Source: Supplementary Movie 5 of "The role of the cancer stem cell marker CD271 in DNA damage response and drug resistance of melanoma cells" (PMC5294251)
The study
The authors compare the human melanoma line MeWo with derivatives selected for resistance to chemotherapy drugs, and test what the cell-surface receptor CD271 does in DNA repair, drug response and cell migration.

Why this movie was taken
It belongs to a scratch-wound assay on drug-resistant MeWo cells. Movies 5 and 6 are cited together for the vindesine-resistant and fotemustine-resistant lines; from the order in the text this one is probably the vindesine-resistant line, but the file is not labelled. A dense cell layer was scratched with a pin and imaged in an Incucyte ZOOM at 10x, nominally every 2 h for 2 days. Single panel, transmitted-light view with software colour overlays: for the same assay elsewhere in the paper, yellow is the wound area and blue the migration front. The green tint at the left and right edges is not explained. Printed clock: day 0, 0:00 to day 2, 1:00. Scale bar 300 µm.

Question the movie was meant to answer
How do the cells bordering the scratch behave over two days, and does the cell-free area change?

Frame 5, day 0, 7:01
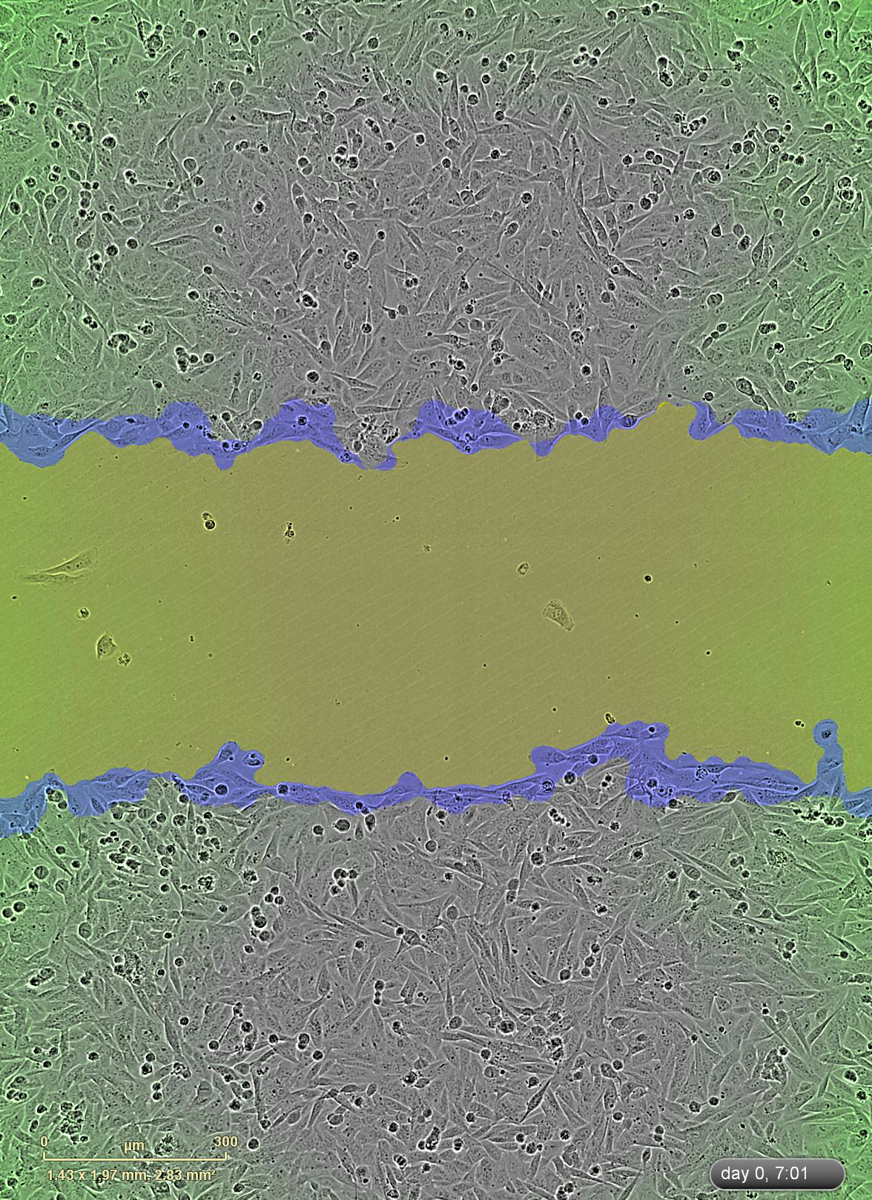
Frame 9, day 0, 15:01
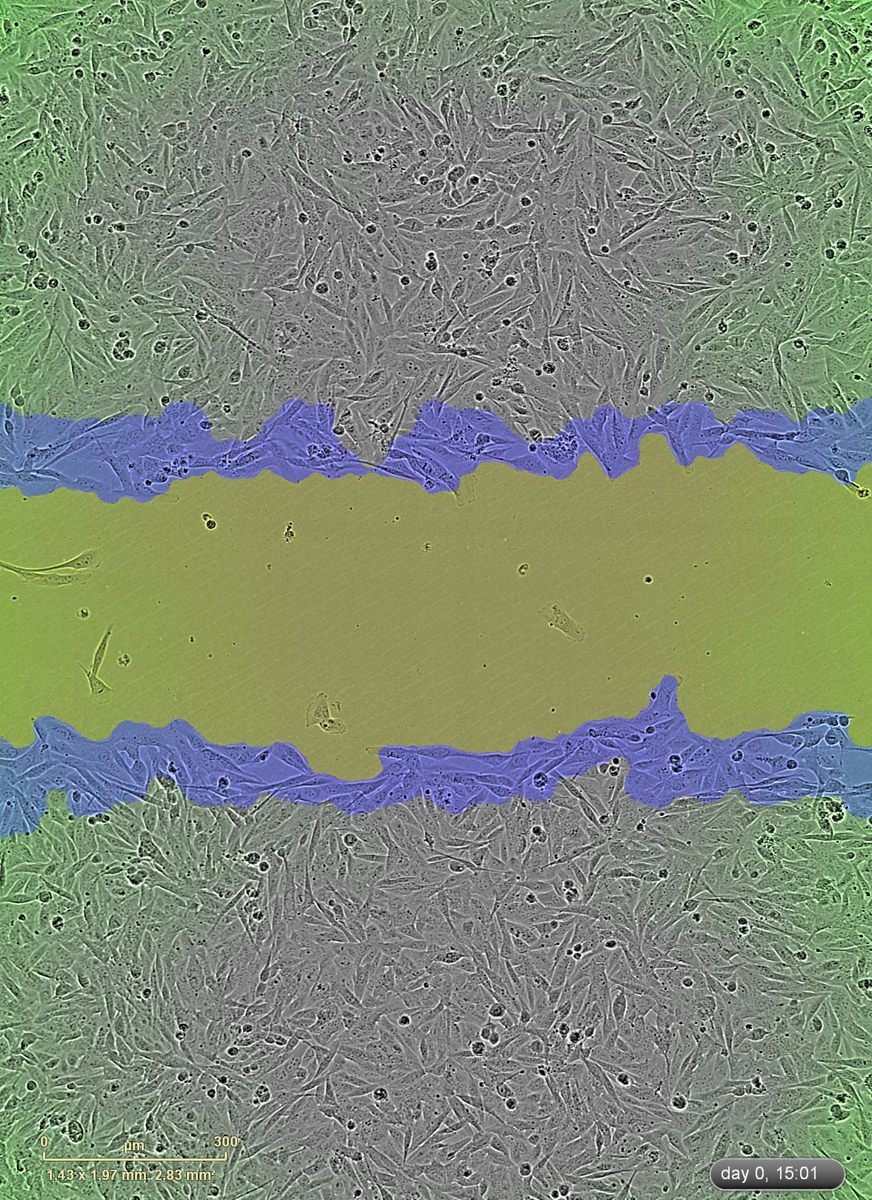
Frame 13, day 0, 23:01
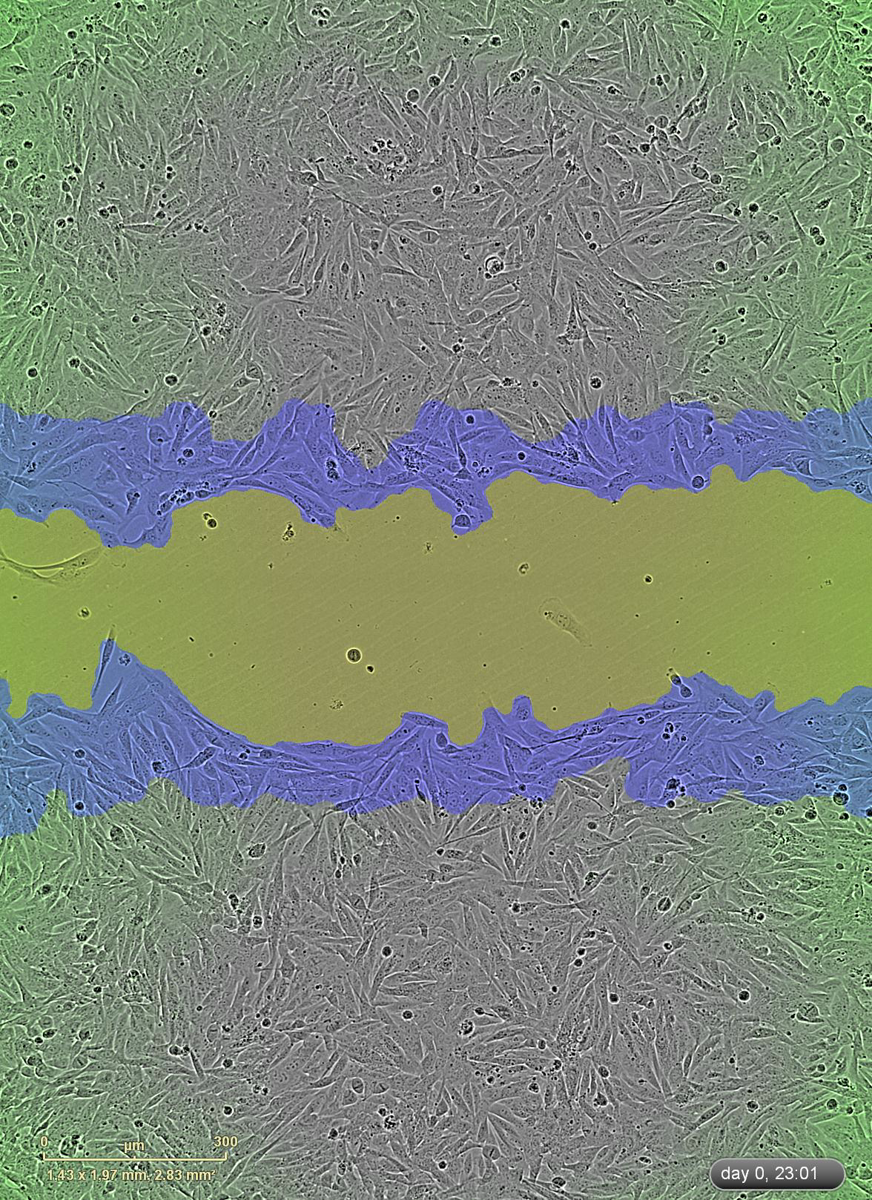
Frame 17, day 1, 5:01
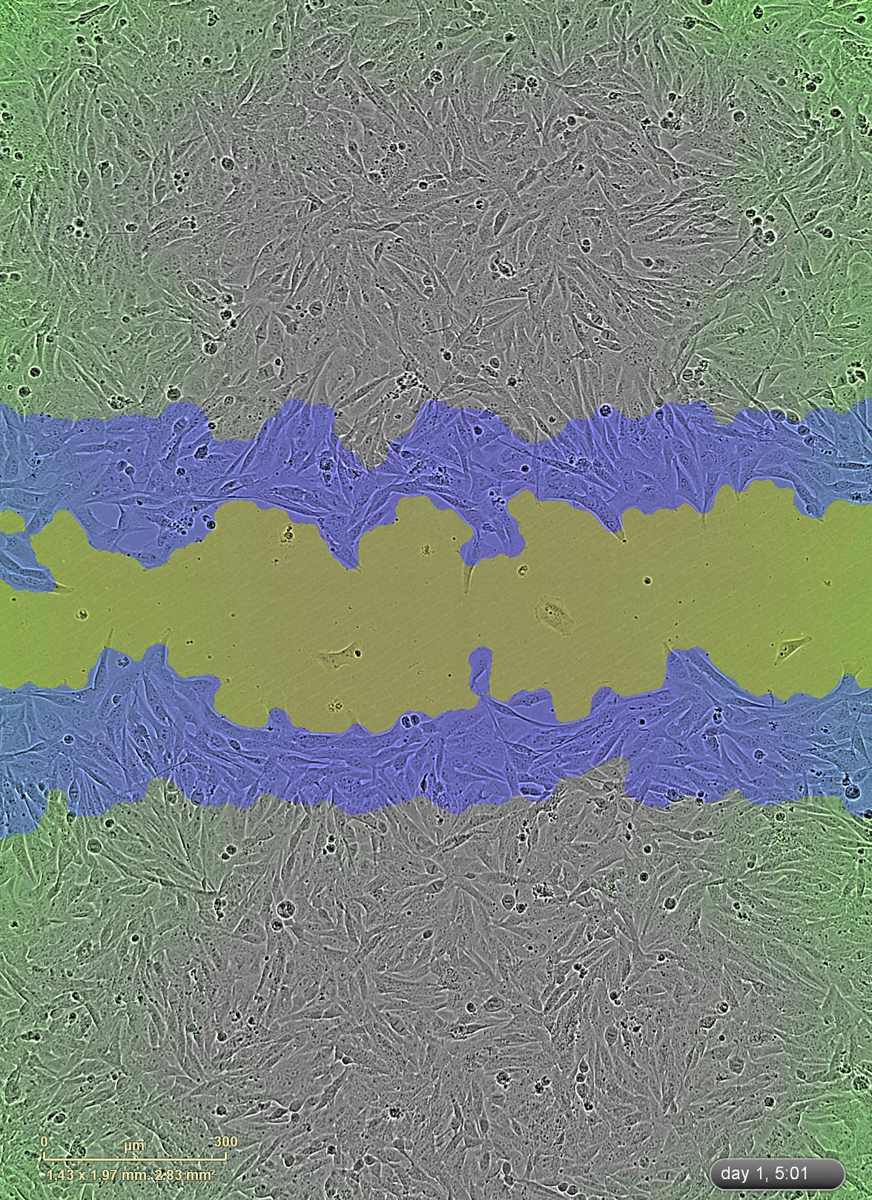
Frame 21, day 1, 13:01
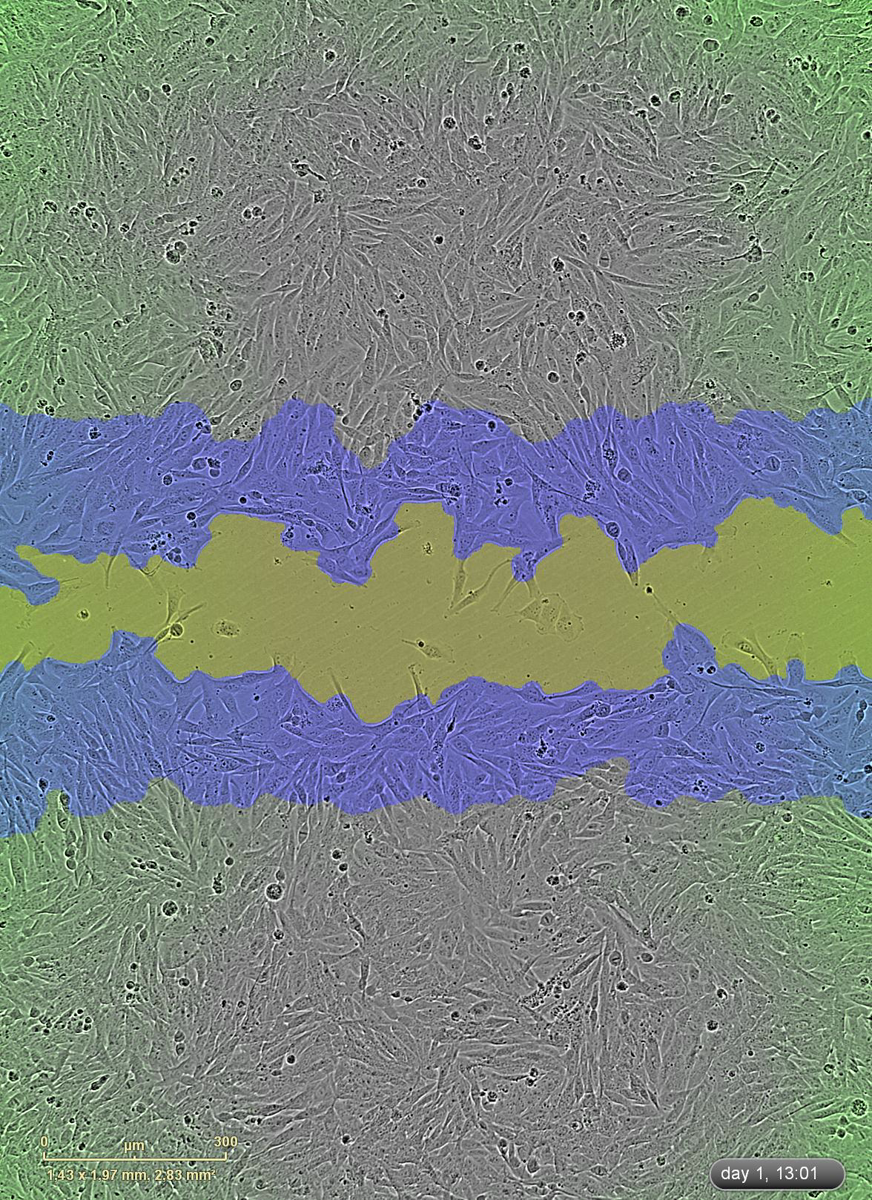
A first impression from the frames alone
Mitoses of tip and gap cells cluster about one day after the scratch. Seen: the lower leader rounds at 21:01. The lone open cell and the upper leader round at 23:01, the mid-gap cell shows a plate-like bar at day 1, 1:00, and a stranded-pair cell forms a doublet at 3:02. That is about five rounding events in roughly six hours among very few exposed cells, with almost none among them earlier. Known: release from contact inhibition can let quiescent cells re-enter the cycle and divide about a day later. Inference: the scratch may have partly synchronised the freed cells, giving a delayed pulse of division that seeds the gap. Some roundings, notably the upper leader, are only probable mitoses.

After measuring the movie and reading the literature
Gap-cell divisions are real; a pulse isn't established
In one film of a scratched melanoma layer, cells in and at the tips of the gap do divide about a day after the scratch (9 of 19 such events fall in that window), but divisions also occur before and after, and the cluster is too small to tell from chance.

What could not be tested comes first: there is one field, no replicate wells, no cell-cycle marker, and no true rate per exposed cell. The cause proposed by the first reader therefore stays untested in individual cells.

The movie shows a wound in a drug-resistant melanoma layer, very probably MeWoVind because the closed 49 h panel matches Supplementary Figure 6B. The reader saw five roundings among tip and gap cells at 21-27 h and proposed that the scratch freed resting cells, which then divided together.

All five events hold up: four give two cells or a doublet directly, and the mid-gap cell shows a sharp plate and is clearly two cells by frame 21. The upper leader remains probable. At least four more tip events, one of them only probable, fall in the same window.

The cluster is weaker than claimed. I scored time-shuffled crops, with partial blinding because I had already seen the frames. Within 40 px of the gap, 53 events split 18 before, 12 during and 23 after, with 11.0 expected during. Narrower zones lean towards the claim: 11 of 30 within 20 px (p 0.03) and 9 of 19 within 12 px (p 0.009; p 0.024 against later frames). But the window came from these same data, and allowing for any five-frame window gives p 0.37 and 0.11. One-hour scans also fall inside the window; without frame 14 the 12 px zone gives 7 of 17, p 0.018 uncorrected and 0.23 by scan. A weak pulse is neither shown nor excluded. Early tip divisions may be hidden among reattaching round cells.

A general resting state is contradicted: the deep sheet shows plates from the first hours to frames 20 and 24, and cells were plated just 24 h before wounding. Deep counts are lower bounds. In movie 6, 5 of 14 possible edge mitoses fall in the window, about 2.9 expected, but three share one spot, so it neither repeats nor refutes the finding. The GFP-overlaid movies were not scored.

The source paper reports wound widths and migration only. A one-day mitotic rise after scratching is published in rat liver progenitor cells; serum-restimulated keratinocytes begin dividing at 25-30 h. At most a new cell type would be left.

My conclusion: ordinary ongoing division made conspicuous by isolated cells, about 68% likely; a weak real pulse of a known kind, about 22%. Scoring the eight replicate wells per exposed cell at even intervals would decide it.

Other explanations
1) Real partial synchrony of freed cells, a weak pulse at 21-27 h (about 22%). For: 9 of 19 within 12 px; a published rat liver cell scratch shows a mitotic dip at 10-12 h and ~3-fold rise at 24 h. Against: scan p 0.11 (0.23 without frame 14); no peak within 40 px; not shown in movie 6; one field.
2) Whole-culture effect of washing, wounding or recent plating (about 7%). For: plating 24 h before. Against: only 4 of 27 clear deep mitoses in the window, though deep detection is incomplete.
3) Sampling artefact alone (about 3%). One-hour scans fall in the window, but all five named events survive dropping frame 14, so this can inflate, not create, the cluster.
Release of the freed cells from contact-inhibited rest, the reader's cause, is untested in single cells; the dividing sheet argues against it as a general state.

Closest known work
PMC13319447 (opened at passages), nearest: scratched rat liver progenitor cells; G1 arrest and ~2-fold lower mitotic index at 10-12 h, ~3-fold higher at 24 h, still high at the remnant edge at 40 h. Same: timing and place of the proposed pulse. Differs: non-melanoma line, 70% of area removed, fixed counts and DNA cytometry, three experiments. Left as new: at most the same response in a drug-resistant melanoma line, not established here.
PMC6131553 (opened at passages): quiescent HaCaT sheets restimulated with serum begin dividing at 25-30 h. Same: about one-day delay. Differs: imposed starvation, no wound.
PMC5324070, PMC9658457, PMC4208362: search results only, not opened.

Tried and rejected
Drift or repeated frames: shifts of 0-4 px, no repeats. Failed cytokinesis of the mid-gap cell, suspected because one broad cell is seen at frames 16-18: rejected, two territories by frame 21. A first, stricter pass over the whole field found 13 clear edge plates, 2 in the window (p 0.79), or 21 with probable ones, 7 in the window (p 0.13); it undercounted tip cells, so a more sensitive edge pass was made. Choosing zone widths of 12, 20 and 40 px is itself a multiple comparison that I did not correct for. Movie 4 as a control: unusable.

